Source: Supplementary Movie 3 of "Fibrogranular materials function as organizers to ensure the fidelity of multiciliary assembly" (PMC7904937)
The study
The authors examine fibrogranular materials, arrays of electron-dense granules found in cells that are making many centrioles and cilia. Pcm1 is a known protein component of these granules. They use siRNA against Pcm1 in cultured mouse ependymal cells, taken from newborn (P0) brain and induced to become multiciliated by serum starvation.

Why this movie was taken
It is part of the examination of cilia in siRNA-treated cells. Living cells at day 10 of differentiation were filmed by high-speed differential interference contrast microscopy, without fluorescence. Three panels, left to right: control siRNA (Ctrl-i), and two independent Pcm1 siRNAs (Pcm-i1, Pcm-i2). Black arrowheads in the first frame point to multicilia. In one multiciliated cell per panel, coloured dots (red, green, blue, cyan) mark four trackable cilia; their manually tracked tip trajectories are overlaid for the first 77 ms only. Frames are 7 ms apart, from 0 to 343 ms (clock at top left), played at 10 frames per second. Scale bar 5 µm.

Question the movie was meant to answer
How do the cilia move in each of the three siRNA conditions, and does their motion differ between them?

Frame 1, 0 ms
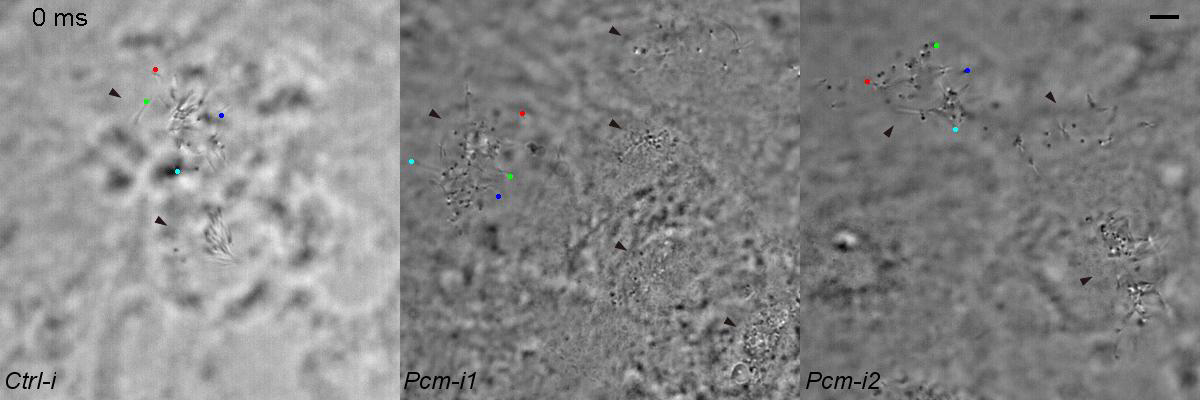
These are cultured mouse ependymal cells, each carrying a tuft of motile cilia on its apical surface. Each cilium grows from a basal body, a centriole made during the cell's burst of centriole production and then docked at the membrane. Inside it, dynein motors slide microtubule doublets against one another, and the structure's constraints turn sliding into bending. In the brain, basal bodies aligned in a common direction let the cilia beat together and drive cerebrospinal fluid. Pcm1 is a component of the fibrogranular material around the forming centrioles, so its depletion could affect basal body number or placement, or delivery of ciliary components; the beat is a functional readout of what was built.

At day 10, cells in all three conditions have already made multicilia, so neither Pcm1 siRNA has abolished ciliogenesis in these cells. In the control, cilia form compact tufts, and those of the lower cell lie nearly parallel, as expected if they share a beat axis or phase. In the marked Pcm1-siRNA cells, cilia splay in several directions around the cell, with many seen as dots, probably shafts viewed end-on or tips. That hints at poorer alignment, but one instant cannot separate orientation from beat phase, and motion is still unknown.

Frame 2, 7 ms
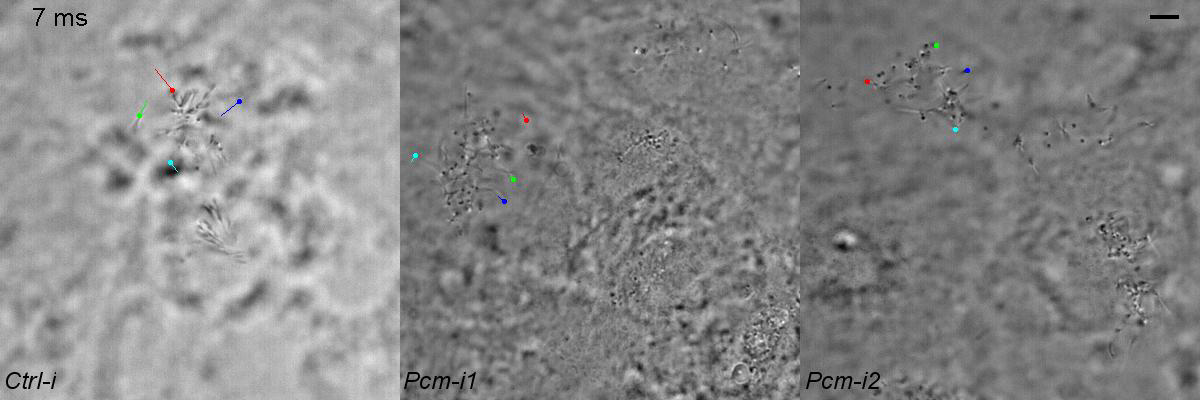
The control cilia are in mid-stroke, with dynein-driven bends sweeping their tips several micrometres within 7 ms. By the scale bar, the four tracked tips move roughly 2 to 5 µm, a few hundred µm per second or more. The tips go in different directions, so these cilia differ in phase or beat axis, and the compactness of the control tufts did not mean strict synchrony. In the lower control cell, the near-parallel bundle opens into a curved fan, as expected when many cilia bend at once.

The tracked Pcm-i1 tips move only about 1 to 1.5 µm, and the Pcm-i2 tips show no resolvable displacement. Reduced motility after Pcm1 depletion would fit, perhaps through faulty axoneme assembly or delivery of ciliary components. One interval could also catch slow turning points or movement along the optical axis. Four tips still at once in Pcm-i2 makes coincidence less attractive, but the beat is not yet established.

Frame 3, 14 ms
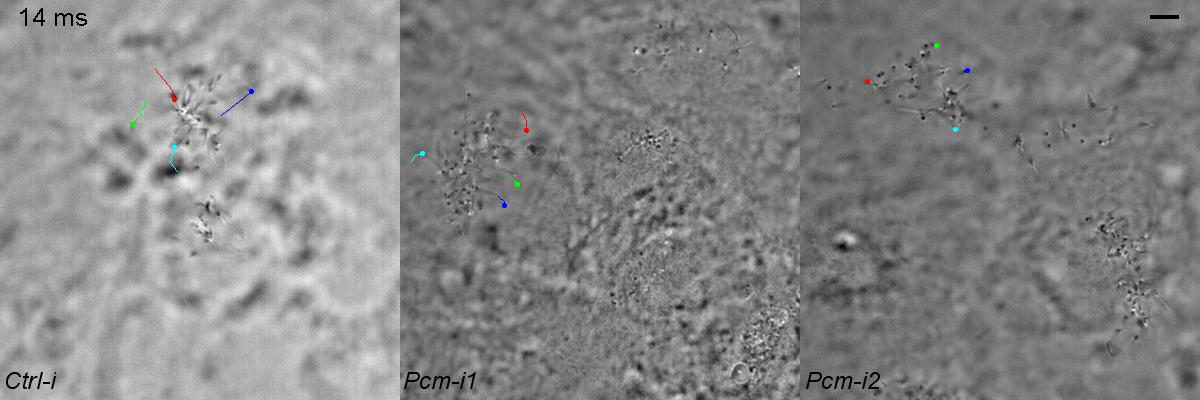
The control cilia are carrying on through the same stroke, but each is now at a different point in it. One tracked tip slows from about 5 to 1.5 µm per interval, probably nearing a reversal, two continue outward at roughly 2 to 3 µm, and the fourth speeds up and turns, so its tip follows a bent path. In the lower control cell, the fan of long shafts has become a cluster of short stubs within 7 ms. Its cilia have probably swung together toward upright, pointing along the optical axis, which suggests that many of them share a phase.

The Pcm-i1 tips keep moving along short paths, about 0.5 to 1.7 µm each, so their dyneins evidently still bend the axonemes, only more slowly so far. The Pcm-i2 tips remain in place. Two still intervals in all four cilia make a shared brief turning point less likely and favour immotility, though 14 ms could still be only part of a cycle.

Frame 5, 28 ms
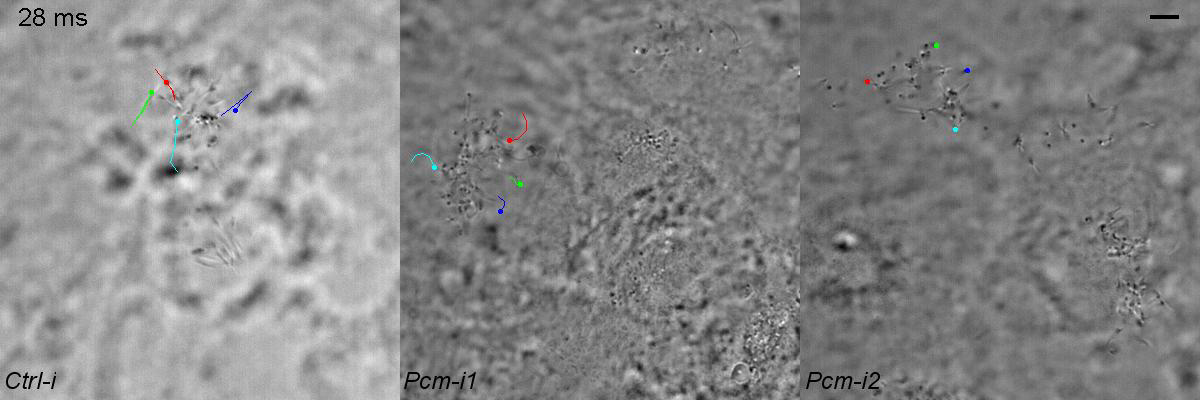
The control cilia have turned from one half of their beat into the other. Dynein sliding has probably switched to the opposite side of the axoneme: three of the four tracked tips have reversed and run back close to their outgoing paths, one of them pausing after about 4 µm, while the fourth goes on and slows. Near-overlapping strokes indicate back-and-forth, roughly planar beating. In the lower control cell, the stubs lengthen again into a parallel fan, supporting a shared phase there.

The Pcm-i1 cilia move differently. Two tips trace smooth arcs and a third hooks, all turning clockwise in this view, while the fourth barely moves. This hints at rotation, which in mouse ependymal cilia is known to follow loss of the central pair (PMC8490363), though no circle has closed.

The four marked Pcm-i2 tips are still immobile as controls reverse, strengthening the case for immotility in that cell. In the lower Pcm-i2 cells, by contrast, many shafts sweep and change shape, so their dyneins work and paralysis is not universal.

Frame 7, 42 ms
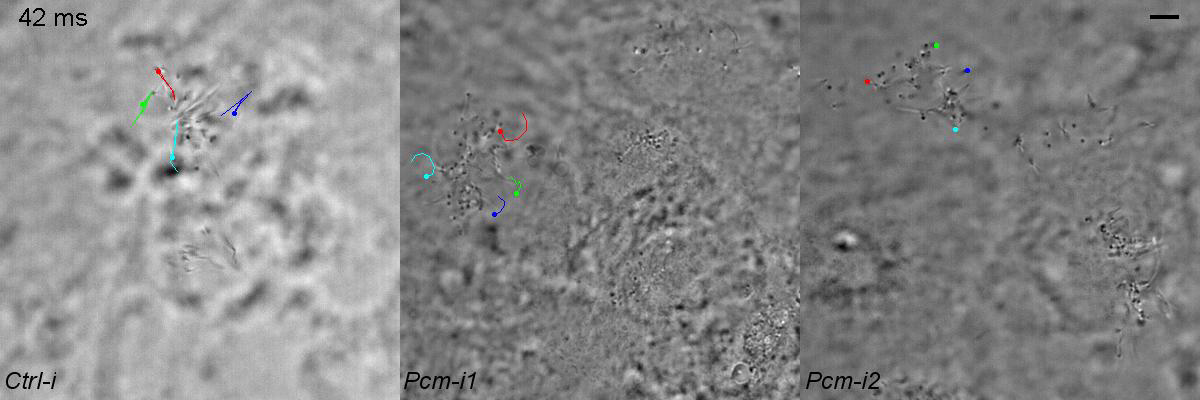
The control cilia are starting another round of planar beating. One tracked tip has returned to an end of its path and paused, a second paused and then reversed, a third reversed twice within 14 ms, and the fourth turned and sped up to nearly 5 µm in 7 ms. Each retraces nearly the same line, as expected when dynein activity alternates between opposite sides of the axoneme. In the lower control cell, the fan breaks into differently angled groups, so its cilia share a phase less tightly than I suggested.

The Pcm-i1 evidence for rotation is stronger. Two tips have gone well past half a turn on loops roughly 4 µm wide, and the formerly sluggish fourth now curves clockwise too. Dynein activity probably passes around the axoneme instead of switching sides, though no loop has closed.

The marked Pcm-i2 cilia remain still while shafts in the lower cells move, so the defect varies between cells, perhaps with knockdown strength.

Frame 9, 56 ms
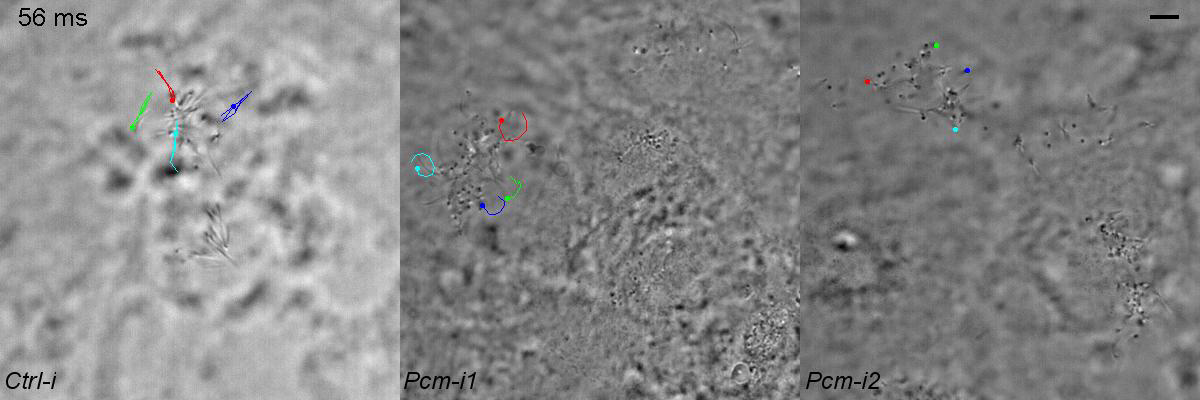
The control cilia are into a second beat cycle along nearly the same paths. One tracked tip leaves the end where it had paused and runs back about 5.5 µm, a second slows into an end it last reached 42 ms earlier, a third reverses within 14 ms, and the fourth continues at a moderate pace. Such a return suggests a beat of roughly 20 to 25 Hz. The third tip fits less well, because it has been turning back every 7 to 14 ms; either that cilium beats about twice as fast or its track mixes neighbouring cilia. In the lower control cell, a broad fan reforms after a moment of stubs and one bundle, so its cilia periodically converge without being locked in phase.

The Pcm-i1 tips extend their clockwise loops by only about 0.7 to 2 µm per interval. One has nearly come round, just inside its starting point, and another has covered roughly three-quarters of a turn. Rotation at perhaps 12 to 16 Hz is now more likely than a bent planar stroke, though its structural cause is not visible.

The marked Pcm-i2 tips have stayed still for longer than a control cycle, so a shared turning point no longer explains them. Shafts in the lower cells still change shape.

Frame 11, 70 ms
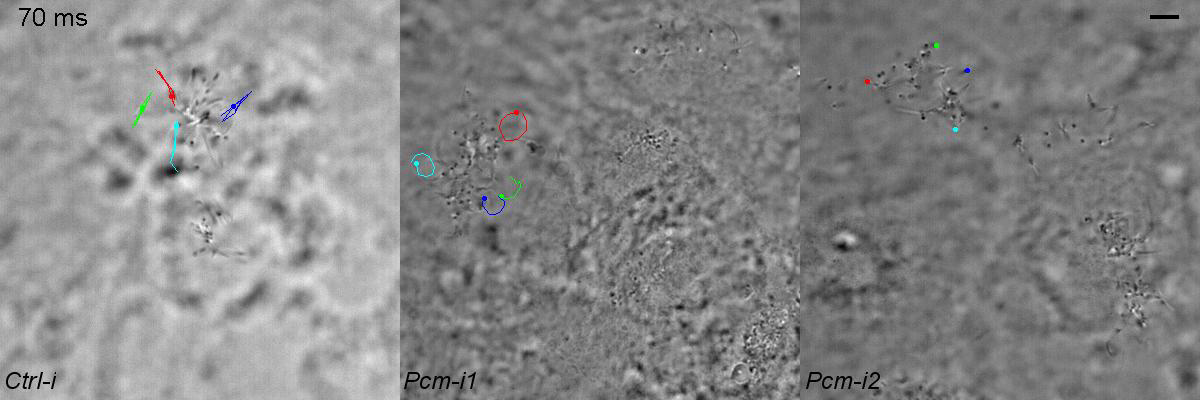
The Pcm-i1 cilia are now completing a rotation instead of reversing a stroke. One tip sweeps about 1.5 µm per interval over the top of its loop and stops roughly 1 µm short of where it began, while another slows but has effectively come round beside its start. With one turn taking about 70 to 75 ms, these two rotate at around 13 to 14 Hz. The other two advance more slowly, still clockwise, with their arcs open. This favours bending that travels around the axoneme. A central-pair defect could cause that, but DIC does not show it.

The control cilia keep to their lines: one tip moves about 2.3 µm out and the same distance back, two turn back from their endpoints and speed up, and the fourth creeps towards its end. That fast mid-stroke and slow turnaround fit alternating planar bending. In the lower control cell, the fan collapses into a tight cluster of stubs and a few long shafts, 56 ms after the similar cluster at 14 ms, so many of its cilia have come back to the same phase.

The marked Pcm-i2 cilia remain immobile, while many shafts in the lower cells keep sweeping.

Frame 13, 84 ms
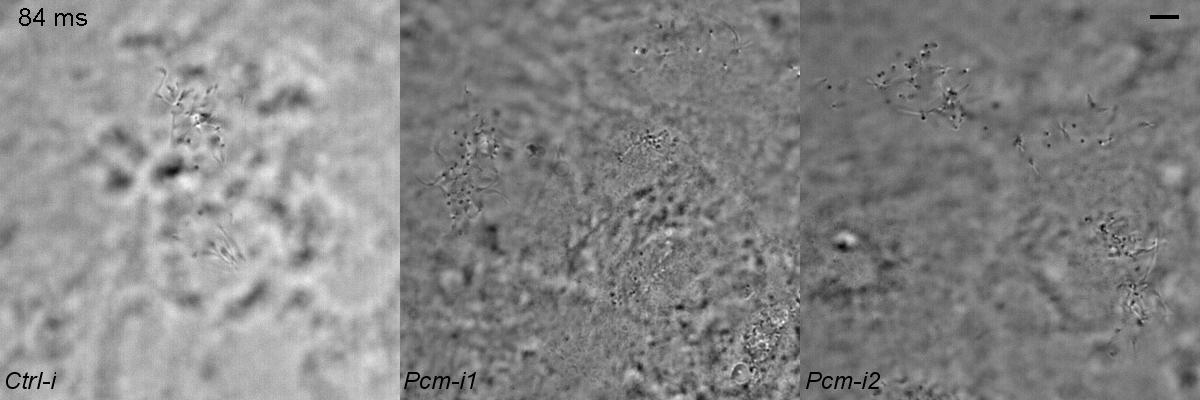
The Pcm-i1 cilia bring the rotation argument close to settled in this cell. By 77 ms one tip advances about 1.5 µm and closes its loop at around 13 to 14 Hz, another hardly moves beside its start, and the other two continue clockwise by about 1 to 2 µm with arcs still open. None retraces its path, although speed varies around the circle. With tracking ended, long shafts splay and curve from both sides at 84 ms while most dark dots stay put. Those dots are thus more likely ciliary bases than the tips I allowed for earlier, fitting shafts that swing around anchored basal bodies, though some could be upright cilia that do not move.

The control cilia keep to their planar strokes: two tips move about 2.3 µm along established lines, a third slows to 1.5 µm and one pauses. In the lower cell, stubs open again into a leaning fan.

The marked Pcm-i2 cilia remain still, but long shafts sweep and bend in the lower cells, so motility there remains substantial.

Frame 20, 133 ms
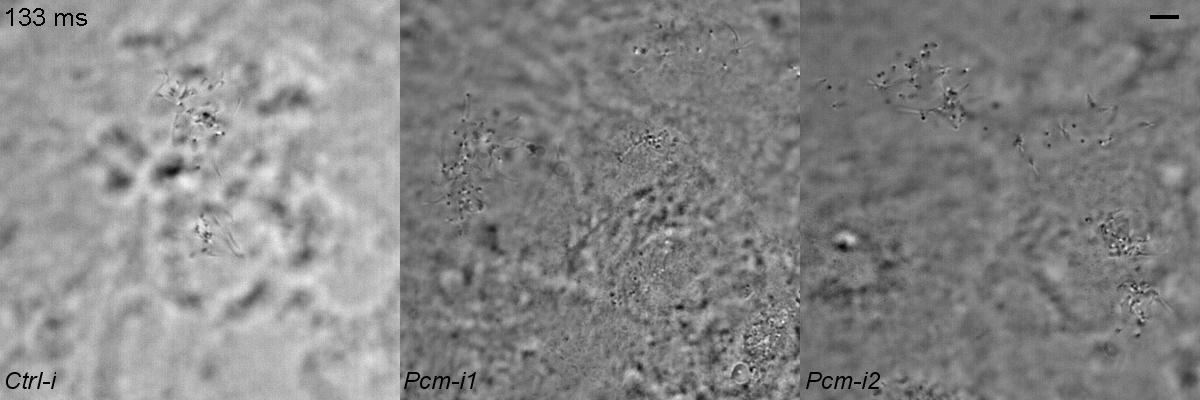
The control cilia run through roughly one more beat without needing any outside trigger, as expected of dynein activity that switches sides in a self-sustained cycle. In the upper cell, scattered shafts slant together and then radiate as a tuft by 98 to 119 ms, then spread again, and at 133 ms the arrangement resembles that at 84 ms. A return after about 49 ms supports a beat near 20 Hz. The lower cell's cilia split into diverging groups, bundle at 119 ms and at 133 ms form the same stub cluster as at 70 ms. Its cycle of about 60 ms is slower, so the two cells are not locked together.

In the marked Pcm-i1 cell, long shafts keep changing direction around dots that mostly stay put, compatible with continued rotation. A second Pcm-i1 cell, at the edge of the field, also moves throughout its tuft, and by 133 ms it is back to its 49 to 56 ms arrangement. That is a period near 80 ms, as slow as the tracked rotation, though its path cannot be resolved. Two multiciliated cells between them are nearly still.

The marked Pcm-i2 cilia keep the same shapes and positions, now for more than two control cycles, which favours true paralysis over slow beating. In the lower Pcm-i2 cells, long curved shafts swing out and shorten again, so some axonemes remain active. Both siRNA cultures thus mix moving and still cells, probably through variable knockdown or assembly.

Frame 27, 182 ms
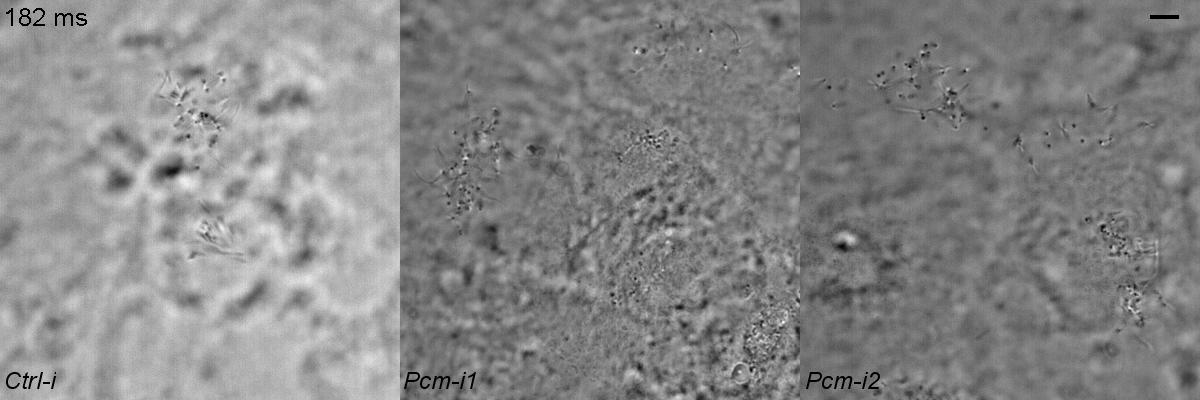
The control cilia complete another self-sustained beat. In the upper cell, scattered shafts lean together by 147 to 154 ms, radiate as a tuft at 168 to 175 ms, then disperse at 182 ms into nearly the arrangement of 133 ms. That second 49 ms return shows a steady dynein-driven rhythm near 20 Hz. The lower cell's cilia open into a fan, converge into a long curved bundle at 154 ms, split again, and by 182 ms gather into short shafts beside a bundle, closely matching 126 ms. That return after about 56 ms confirms a slower beat there, near 17 to 18 Hz, so each cell's cilia seem to keep their own pace.

The marked Pcm-i1 cilia do not return to their earlier pattern after this control-length cycle: shafts prominent on one side at 133 ms give way to shafts splayed on the other. This fits the slower rotation of about 70 to 75 ms.

The marked Pcm-i2 cilia remain immobile, now for about 180 ms, while shafts in the lower cells still sweep. One outlying cilium at the edge of those cells is back at its 105 ms position by 161 ms, a cycle of about 56 ms, so this Pcm-i2 axoneme beats at nearly control pace.

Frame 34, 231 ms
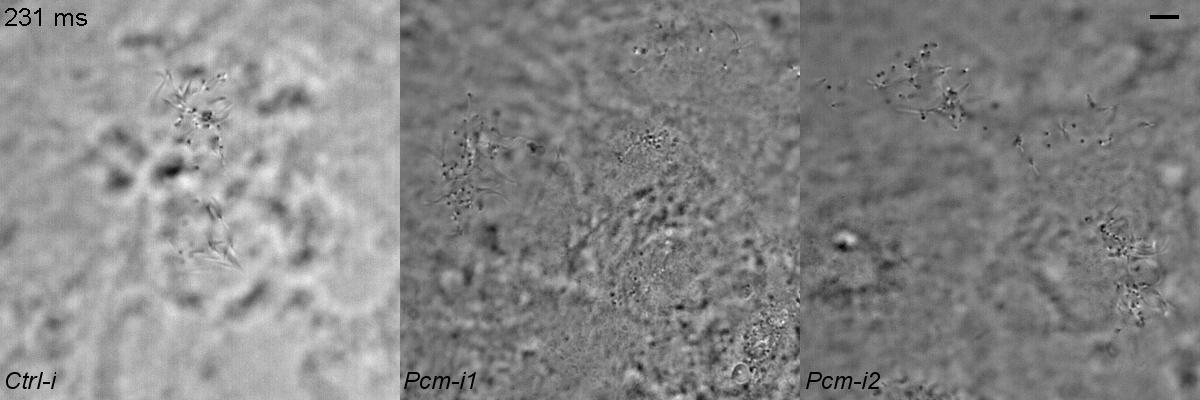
The control cilia complete another dynein-driven beat, each cell at its own pace. In the upper cell, scattered shafts gather by 196 ms, slant together at 210 ms, radiate as a tuft at 217 to 224 ms, then reopen. At 231 ms several ciliary ends are back where they were at 182 ms, a third return near 20 Hz, though some shafts lie differently. The lower cell's cilia form their stub cluster at 189 ms, 56 ms after the one at 133 ms, then open into a fan, split into diverging bundles and end with tips grouped at opposite sides. At 231 ms they look unlike 182 ms and resemble 168 ms instead, as a cycle of about 60 ms predicts.

The marked Pcm-i1 cell's shafts swing around their anchored bases, and at 231 ms their arrangement most resembles that at 154 ms. A return after about 77 ms is what one slow turn should give, so the rotation rate measured from the tracked tips probably persists, although arrangement alone does not prove a circular path.

The marked Pcm-i2 cilia remain immobile through more than four control cycles. In the lower cells, long shafts extend, shorten and splay, so motors still work in some axonemes.

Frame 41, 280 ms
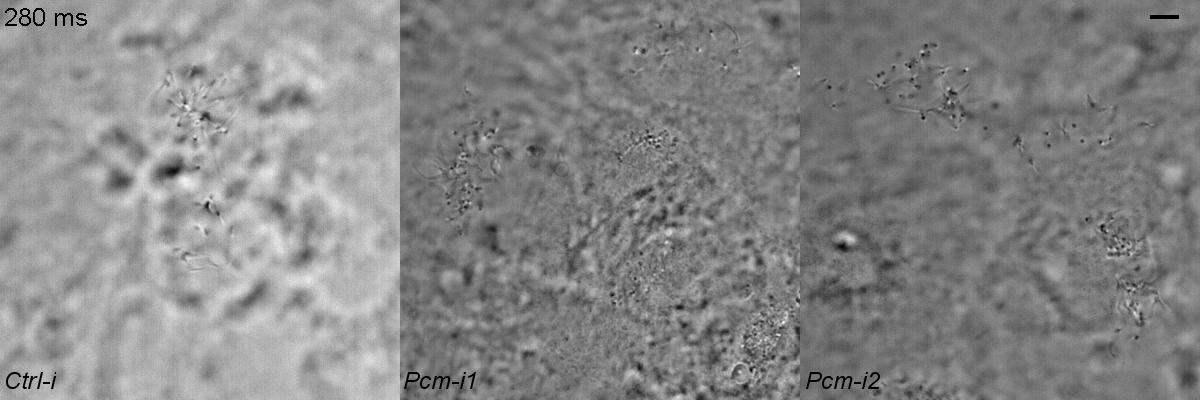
The control cilia go through another dynein-driven beat, and each cell keeps its own rhythm. In the upper cell, scattered shafts slant together at 245 to 266 ms and radiate as a tuft at 273 ms, 49 ms after the last such tuft. At 280 ms they are still more tuft-like than at 231 ms. A lag that builds up over successive 49 ms steps suggests a period nearer 51 ms than 49, still close to 20 Hz. The lower cell's cilia form their stub cluster at 252 ms, 63 ms after the one at 189 ms. By 280 ms they are in a different part of the stroke, with tips split into opposite groups as at 224 ms. The cluster thus appears once per cycle of about 60 ms, probably when most of these cilia point along the optical axis together.

The marked Pcm-i1 cell's long shafts shift from one side of the tuft at 231 ms to the other at 280 ms, compatible with slower rotation.

The marked Pcm-i2 cilia stay still, as do scattered cilia beside that cell, so paralysis extends beyond the marked tuft. Shafts in the lower cells still bend and change length.

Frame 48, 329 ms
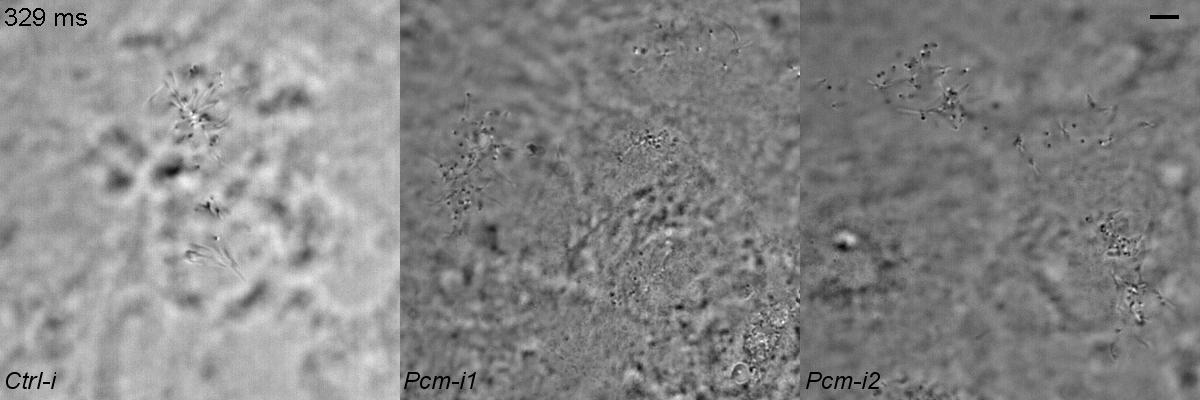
The control cilia complete another beat, with the two cells still at slightly different paces. In the upper cell, cilia disperse with long outer shafts at 294 ms, slant together at 308 to 315 ms and radiate as a tuft at 322 ms, 49 ms after the last one. In the lower cell, splayed shafts open into a fan, draw into a long bundle at 308 ms, pass through a looser stub cluster by 315 ms, about 63 ms after the last, and by 329 ms resemble both 273 and 280 ms. Its six clusters since the start average 60 ms apart, near 17 Hz, against roughly 20 Hz above. Similar but unequal frequencies suggest that axonemal dyneins set the pace locally, without coupling between the two tufts.

The marked Pcm-i1 cell's long shafts, prominent on its outer side at 280 ms, are redistributed by 329 ms without a control-like return, still compatible with slower rotation.

The marked Pcm-i2 cilia remain immobile through more than six control cycles, while shafts in the lower cells shorten and splay again. Pcm1 depletion thus accompanies mixed motility defects, probably reflecting variable axoneme assembly or knockdown.

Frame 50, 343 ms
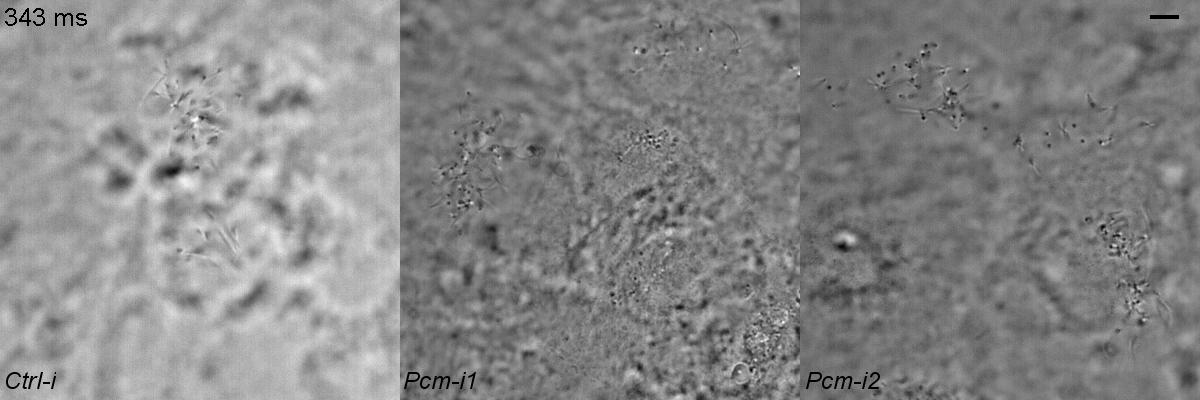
The control cilia end the movie partway through another beat, still driven by alternating dynein activity. In the upper cell the radiating tuft opens within 14 ms into scattered shafts leaning different ways. In the lower cell, stubs lengthen while the long bundle gives way to diverging shafts, so their phases are again only partly shared.

The marked Pcm-i1 cilia keep redirecting their shafts around fixed bases, compatible with rotation, and the tuft at the edge of that field keeps moving too. Most cilia of the Pcm-i1 cells between them, including one curved shaft, have held their shape since tracking ended, and only a few shafts shift slowly. Near-paralysis is therefore not confined to Pcm-i2. The marked Pcm-i2 tuft is still immobile, while shafts in the lower cells keep bending.

Across the movie, control cilia beat back and forth at about 17 to 20 Hz, whereas Pcm1-siRNA cilia rotate more slowly, stand still or retain some motility. Pcm1 is thus probably needed less for growing cilia than for giving them normal motility, perhaps through axoneme assembly, though few cells are shown and DIC cannot reveal the missing component.

